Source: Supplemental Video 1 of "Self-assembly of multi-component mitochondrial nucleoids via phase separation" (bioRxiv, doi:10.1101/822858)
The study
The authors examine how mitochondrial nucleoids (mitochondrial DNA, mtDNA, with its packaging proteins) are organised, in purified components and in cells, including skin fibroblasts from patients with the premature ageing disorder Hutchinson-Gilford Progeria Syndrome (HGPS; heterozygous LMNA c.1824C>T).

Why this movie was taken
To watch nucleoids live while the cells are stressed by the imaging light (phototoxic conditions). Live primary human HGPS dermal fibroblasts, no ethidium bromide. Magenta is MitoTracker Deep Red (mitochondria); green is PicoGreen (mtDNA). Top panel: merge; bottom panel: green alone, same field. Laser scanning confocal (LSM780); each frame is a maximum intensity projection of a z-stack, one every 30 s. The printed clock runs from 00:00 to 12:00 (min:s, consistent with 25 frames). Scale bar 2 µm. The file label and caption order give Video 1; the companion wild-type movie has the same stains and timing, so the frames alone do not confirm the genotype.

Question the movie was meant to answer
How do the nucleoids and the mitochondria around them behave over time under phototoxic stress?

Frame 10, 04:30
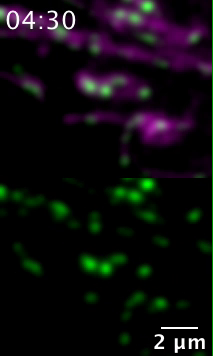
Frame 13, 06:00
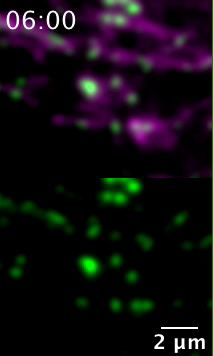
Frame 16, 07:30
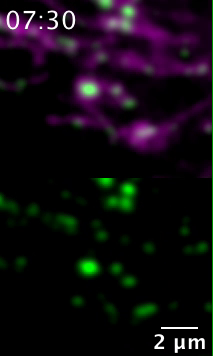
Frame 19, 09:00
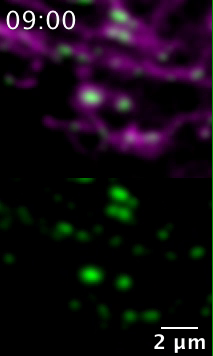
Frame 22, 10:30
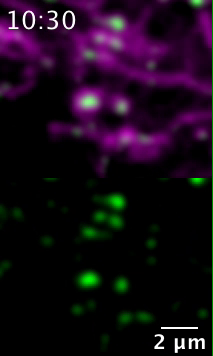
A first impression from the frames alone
Swelling follows coalescence and centres on the merged nucleoid, twice. Frames: the mitochondrion is about 0.9 µm wide at the first merger and widens to about 1.2 then 1.4 µm afterwards, with the merged mtDNA near its middle. The second lobe becomes a distinct swelling at 09:00-10:30, after its own nucleoids joined. Known: swollen mitochondria with enlarged nucleoids are usually read as swelling or lost cristae letting nucleoids cluster. Inference: the reverse order seen here suggests that a large nucleoid may locally displace cristae, concentrate photodamage from bound PicoGreen, or mark a site where the inner membrane is already disrupted but the width is still normal. Two cases, in one organelle, cannot decide.

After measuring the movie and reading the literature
Mitochondrion was already widening before its DNA merged
In one light-stressed skin-cell mitochondrion, the site where clumps of its DNA merged had almost doubled in width before they touched, so the merger cannot have started the swelling; what did, and whether the merged clump adds to it later, was not tested.

What cannot be tested comes first. These files hold no inner-membrane label, no 3D stack and no control with light aimed elsewhere, and my attempt to measure matched non-merging nucleoids failed. So the cause of the swelling is untested.

The order can be tested. The first reader saw a mitochondrion swell around merged mtDNA after coalescence, twice. That order holds in 0 of 2 mergers here.

The late swelling at the first merger is real: 1.0-1.1 µm wide from contact (frame 8) to frame 14, 1.5 at frame 16, 1.7 at frame 21, 1.26 at frame 25. But the merger site had already widened steadily from 0.54 µm at frame 1 to 0.91 at frame 7, before contact, while field tubules stayed near 0.55 µm. The reader took the end of this phase as baseline. The movie also opens with a green object as large as the later merged one, in a bulge 1.1-1.2 µm wide, which separates at frame 4.

At the second merger the nucleoid's site goes from about 0.7 to 1.0 µm at contact, then levels or narrows. Its partner's site was already about 1.0.

Other movies do not rescue the order: 0 of 3 measured show it clearly. They do not prove the opposite either; widening clearly before contact is seen in 1 of 4 movies. In S4 merger and widening are too close to separate, and in S3 the late step follows contact with a neighbouring tubule. S2 keeps a large nucleoid for 12 min without swelling.

My preferred reading, inferred at about 60%, is that light damage shortens and rounds the mitochondrion, which both widens it and brings nucleoids together. Length falls as width rises, and a volume proxy shows no trend; two S4 bodies with little mtDNA signal also widen. Against it: the proxy is noisy, early length is unreliable, widening was local to one side, and a second step appears at the merged nucleoid minutes after contact. That step coincides with a tubule joining from below, so it is weak evidence for a nucleoid effect (about 6%).

The source's Fig 1H shows this organelle and its late swelling, and the text compares such nucleoids with those in swollen mitochondria; order is not discussed in what I read. Light-driven shortening with widening and phototoxic expansion with central crista loss in fibroblasts are published. What remains is timing in one organelle, which supports the usual view.

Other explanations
1. Merged nucleoid drives swelling (crista displacement or PicoGreen photodamage): about 7%. FOR: late step at the merged site; S4 continues widening after merger. AGAINST: widening precedes contact in S1; green area no larger than at frame 1; S2 large nucleoid without progressive widening. No inner membrane is imaged, so the mechanism is untested. 2. Osmotic matrix swelling from photodamage, nucleoids gathering in the space: about 18%. FOR: volume cannot be fixed from a projection; fits published photodamage. AGAINST: no trend in volume proxy; the source says hypo-osmotic swelling leaves nucleoids discrete (Fig S4H-I), though that is HeLa with TFAM-mKate2. 3. Neighbouring tubule joining or overlapping, depth and display changes produce the late step: about 15%. FOR: a tubule meets the site at about the time of the step in both S1 (frames 13-16) and S3 (frame 23). AGAINST: the S1 contour becomes round, and relative thresholds remove simple gain.

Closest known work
Nearest opened: PMC10691360 (keyword passages): photo-oxidative stress in HeLa shortens mitochondria, increases width, with swelling; same shape change, but a photosensitiser is used and nucleoids do not appear in passages read. PMC11853634 (keyword passages): phototoxicity of red mitochondrial dyes in fibroblasts gives expanded regions with cristae missing in the middle; nucleoids not tracked. PMC7993880 (passages): swollen A549 mitochondria hold clustered nucleoids in cristae-poor space, without merging; static. PMC13627768 (review): reports Landoni et al. (not opened) that pearling moves nucleoids to pearl centres. PMC11608329 (passages): OPA1 loss alters cristae and nucleoid clusters; no timing. PMC6712041 (abstract only): nucleoids sit in voids between cristae groups. Left as new: only the timing in one organelle, widening before contact, which supports rather than changes the usual view.

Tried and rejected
A check widths (all 0.49 µm) were a script bug, rerun in a check. The control widths at all other nucleoids in a check failed (many zeros and whole-field values from weak magenta), so matched non-merging sites are NOT tested beyond the right nucleoid and the field thickness of a check. The swelling below as control (1.0-1.4 µm until frame 23) has a drifting track and is weak. A first crude volume estimate (2.7 vs 2.4 µm³) was replaced by the proxy of a check. Pure brightness rejected by relative thresholds. Fixed thresholds exaggerate widening and were not used. S2 and S3 segmented areas join neighbours, so only widths were used.

